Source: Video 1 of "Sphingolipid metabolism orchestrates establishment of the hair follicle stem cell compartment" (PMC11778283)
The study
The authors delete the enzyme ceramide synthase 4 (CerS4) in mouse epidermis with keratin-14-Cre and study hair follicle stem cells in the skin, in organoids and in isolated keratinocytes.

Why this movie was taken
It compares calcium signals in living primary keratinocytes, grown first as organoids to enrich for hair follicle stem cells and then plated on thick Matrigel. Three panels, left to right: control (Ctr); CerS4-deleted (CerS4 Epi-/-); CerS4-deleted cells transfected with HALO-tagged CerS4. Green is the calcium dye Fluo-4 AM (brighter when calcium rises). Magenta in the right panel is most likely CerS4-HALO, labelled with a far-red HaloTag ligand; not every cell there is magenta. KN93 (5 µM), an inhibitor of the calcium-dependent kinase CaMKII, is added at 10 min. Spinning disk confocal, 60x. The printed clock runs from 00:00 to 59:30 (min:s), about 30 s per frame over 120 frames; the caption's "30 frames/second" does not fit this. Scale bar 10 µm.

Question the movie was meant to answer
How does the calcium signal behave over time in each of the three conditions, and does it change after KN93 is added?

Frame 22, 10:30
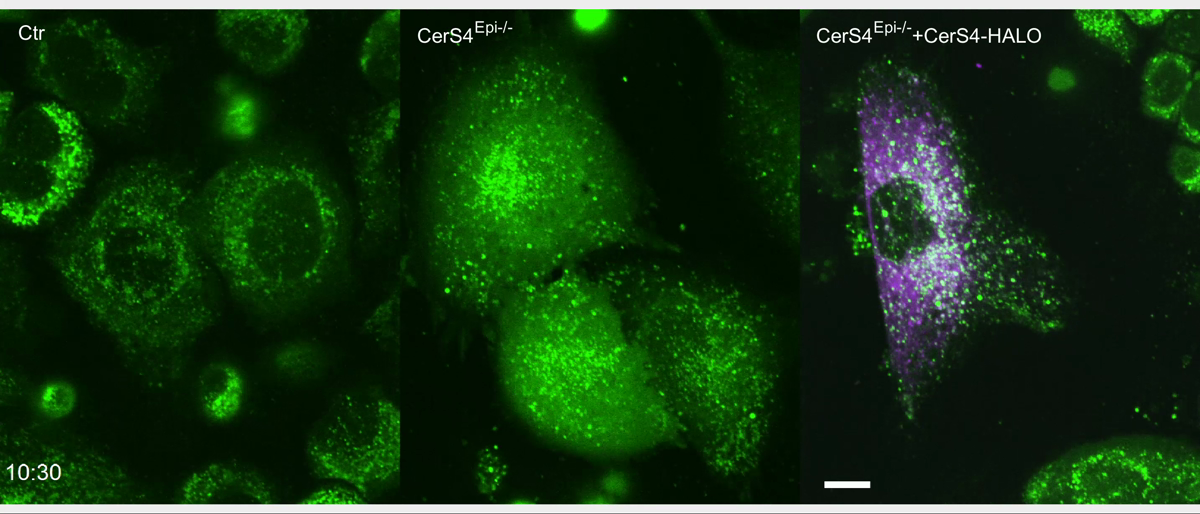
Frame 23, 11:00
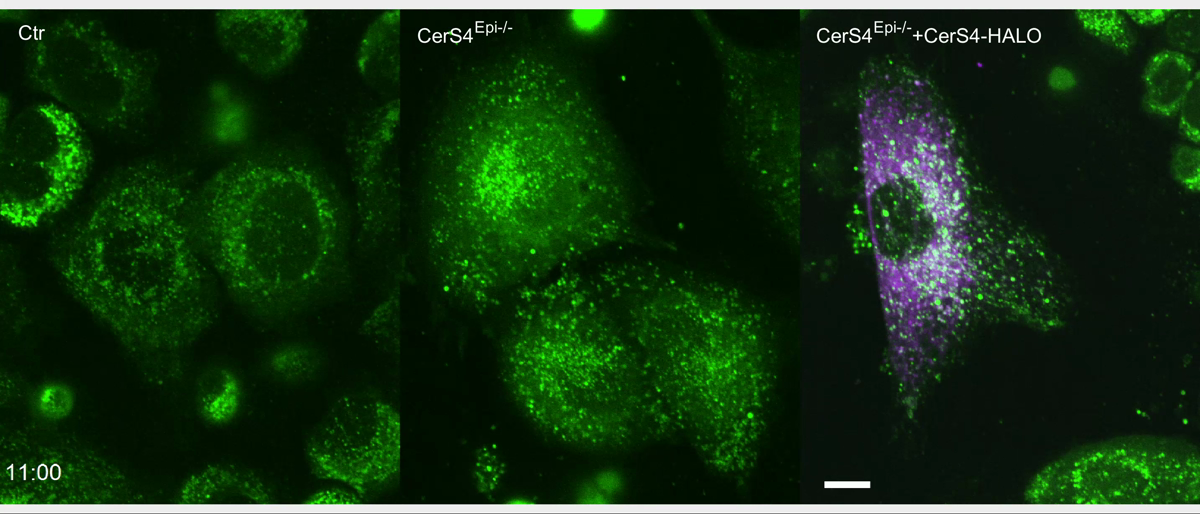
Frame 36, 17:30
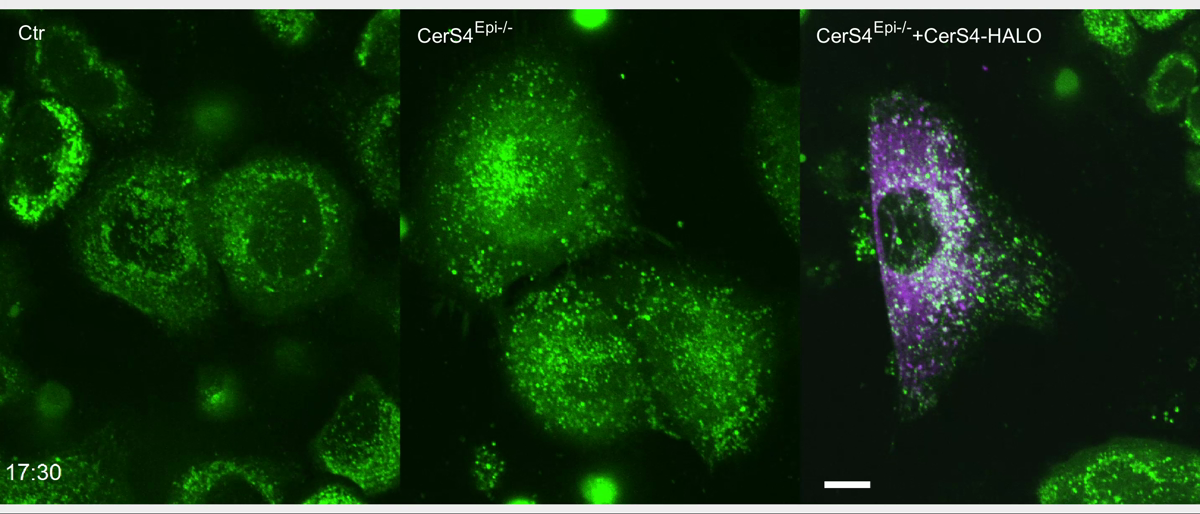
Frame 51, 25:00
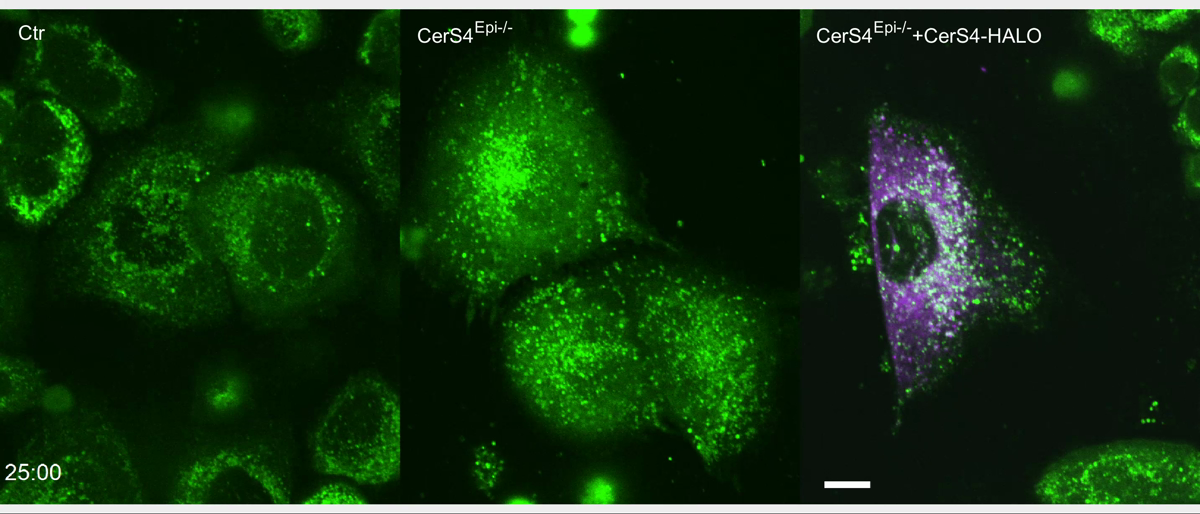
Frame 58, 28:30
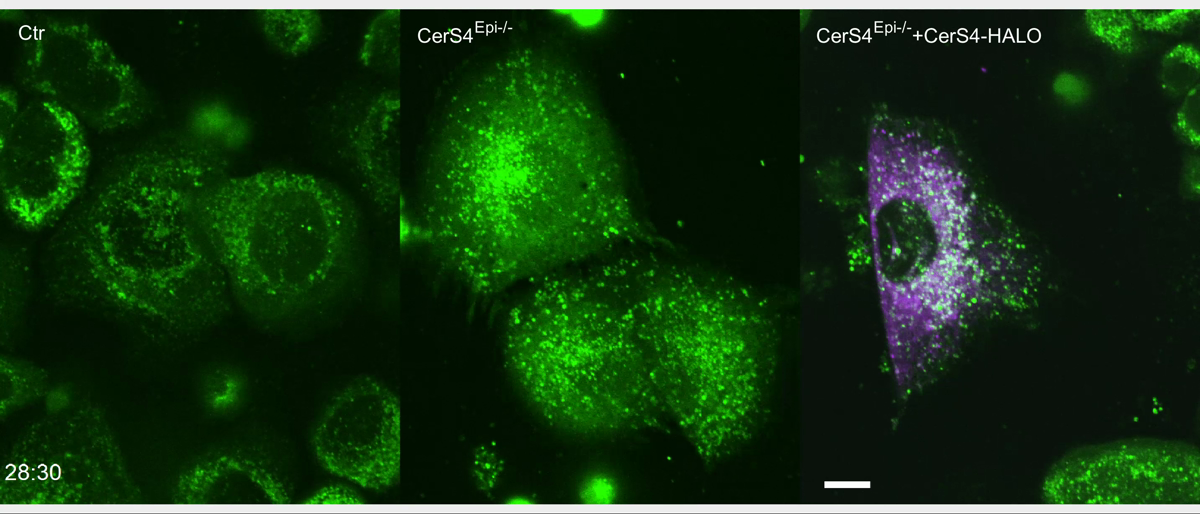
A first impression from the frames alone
Calcium firing skips the touching neighbour but recruits the cell across a gap. Frames: at 10:30 and 32:30 the left cell surges and the upper cell rises with it. The right cell, which shares a long border with the left, stays dim and the glow stops at that border. Only at 29:00 does the right cell join, and it is the weakest of the three. The upper cell looks separated from the pair by a dark cleft, apart from thin processes. Established: calcium waves can travel through gap junctions or released ATP, and clustered firing occurs in normal basal epidermis. Inference: touching does not predict who fires together, so a diffusible signal read with different sensitivity, coupling through the thin processes, or a refractory right cell fits better than simple spread across the shared border. Only three joint events were seen, so chance remains possible.

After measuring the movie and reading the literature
Calcium flashes shared selectively among three neighbouring skin cells
In one group of three CerS4-deleted skin cells, one cell's calcium flashes were joined by a loosely attached neighbour in three of four cases and clearly by its closely attached neighbour in only one of four; what links the cells was not tested, and patchy sharing of this kind is already known in skin.

Cause is untested here: there is no gap-junction or ATP block, no connexin stain and only one frame every 30 s. What can be counted is one trio. The left cell flashes four times. The upper cell joins three of four; the right cell joins clearly in one and faintly in another. At 10:30 the left rises 88%, the upper 26% and the right not at all; at 29:00 the figures are 170, 196 and 126%; at 32:30 left and upper rise 71 and 29%, with only a faint rise on the right. Background and debris stay essentially flat, so these are cell signals.

The first reader's geometry is half right. At firing frames the upper and left cells meet at places along their border, so the cleft is not a complete gap. But on quiet frames that border is clearly darker than the left-right border, and a fifth to two fifths of it is near background. The fair statement is that the looser neighbour shared more often than the tighter one.

Other measurements narrow the story. The right cell flashes alone at 02:30 and rises at 09:00-09:30. The left cell is bright alone in the first frame, so recruitment is not obligatory. The upper cell is already rising at 10:00, so 'left recruits upper' is not shown. Event 1 coincides with KN93 addition, when the HALO panel also jumps and its cell flashes two frames later. Setting aside that event and the one involving all three cells leaves a single selective event (p = 0.017, computed after the fact).

The HALO cell's two flashes were not shared by separate nearby cells, but no second flashing cluster exists, in control or deleted cells, so nothing ties the pattern to CerS4.

The likeliest reading, at about 60%, is incomplete calcium sharing in a small cluster, by gap junctions, ATP or both, with cells of unequal sensitivity or state. A brief refractory state could explain the right cell's absence at 10:30, less well at 32:30.

The paper reports more flashes per cell after CerS4 loss, persisting in KN93, and plots tracks without positions; neighbours are not analysed, and Figs. S3-S4 show no calcium imaging. The nearest known work finds that two thirds of basal-cell events in mouse epidermis skip neighbours and about a third are clusters; HaCaT cells respond unequally to ATP with differing P2Y2. What remains new is a single anecdotal trio.

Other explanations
(a) The first reader's reading, a diffusible signal read with different sensitivity, or coupling through thin processes: this overlaps the best explanation; the strict version, a true gap plus insensitive right cell, about 15%. For: the upper-left border is clearly darker than left-right. Against: the gap is incomplete. 
(b) Refractory right cell: possible for event 1 (it rose 60-90 s before frame 22), poor for event 3, where all three had fired 3.5 min earlier and the other two fired again. About 25% as a contributor to event 1 only. 
(c) Handling at KN93 addition: event 1 starts at the stated 10:00; panel background falls 16 to 13 over frames 22-23; the HALO panel jumps at frame 22 and its cell flashes at frame 24. Against: the right cell did not respond. About 50% for event 1; does not explain 59 and 66. 
(d) Chance: about 10%, because with event 1 and the all-cell event set aside one event remains (p=0.017). 
(e) Stray light, focus or gain: under 3%.

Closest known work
Nearest: PMC10140546 (opened). Mouse basal epidermis in vivo at 2 s: 65.9% of events are cells firing apart from neighbours, 31.3% clusters; coordination needs connexin 43. Same: mixed solo and shared flashes with neighbours skipped. Left as new: only that this is seen in one CerS4-deleted trio in culture, with the looser-attached neighbour sharing more often. 
PMC5919969 (opened): single, clustered and radial spikes in mouse basal layer. 
PMC3594229 (opened): HaCaT ATP waves; neighbours respond unequally with P2Y2 level. 
PMC3963930 (opened): mechanical keratinocyte waves modelled by ATP plus closable gap junctions. 
Not opened: PMC12153901, PMC3574084, PMC7602205; PMC1224173 was unavailable.

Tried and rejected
Stray light, gain and focus artefact: rejected. Distance fall-off of the rise as a sign of spread: not supported, the fractional change is not monotonic. Small-fluctuation correlation (upper-left 0.43, left-right 0.23, upper-right 0.09): not relied on, shared drift or focus can cause it. Contact score over time: depends on cell brightness. Neighbour sharing in other panels: the control and several small boxes give slow or jittery changes from motion or round cells passing (for example control-left frames 17-20, control-top frame 22, HALO round object frame 78), not read as flashes; the fourth, far-right cell of the CerS4-deleted panel shows +6% at frame 22 but +5% at 24 on a near-background box, uninformative. The fluctuating left-edge object rises +64% at frame 59 but also at many other frames, so it is not counted. A check failed and was rerun as a check.

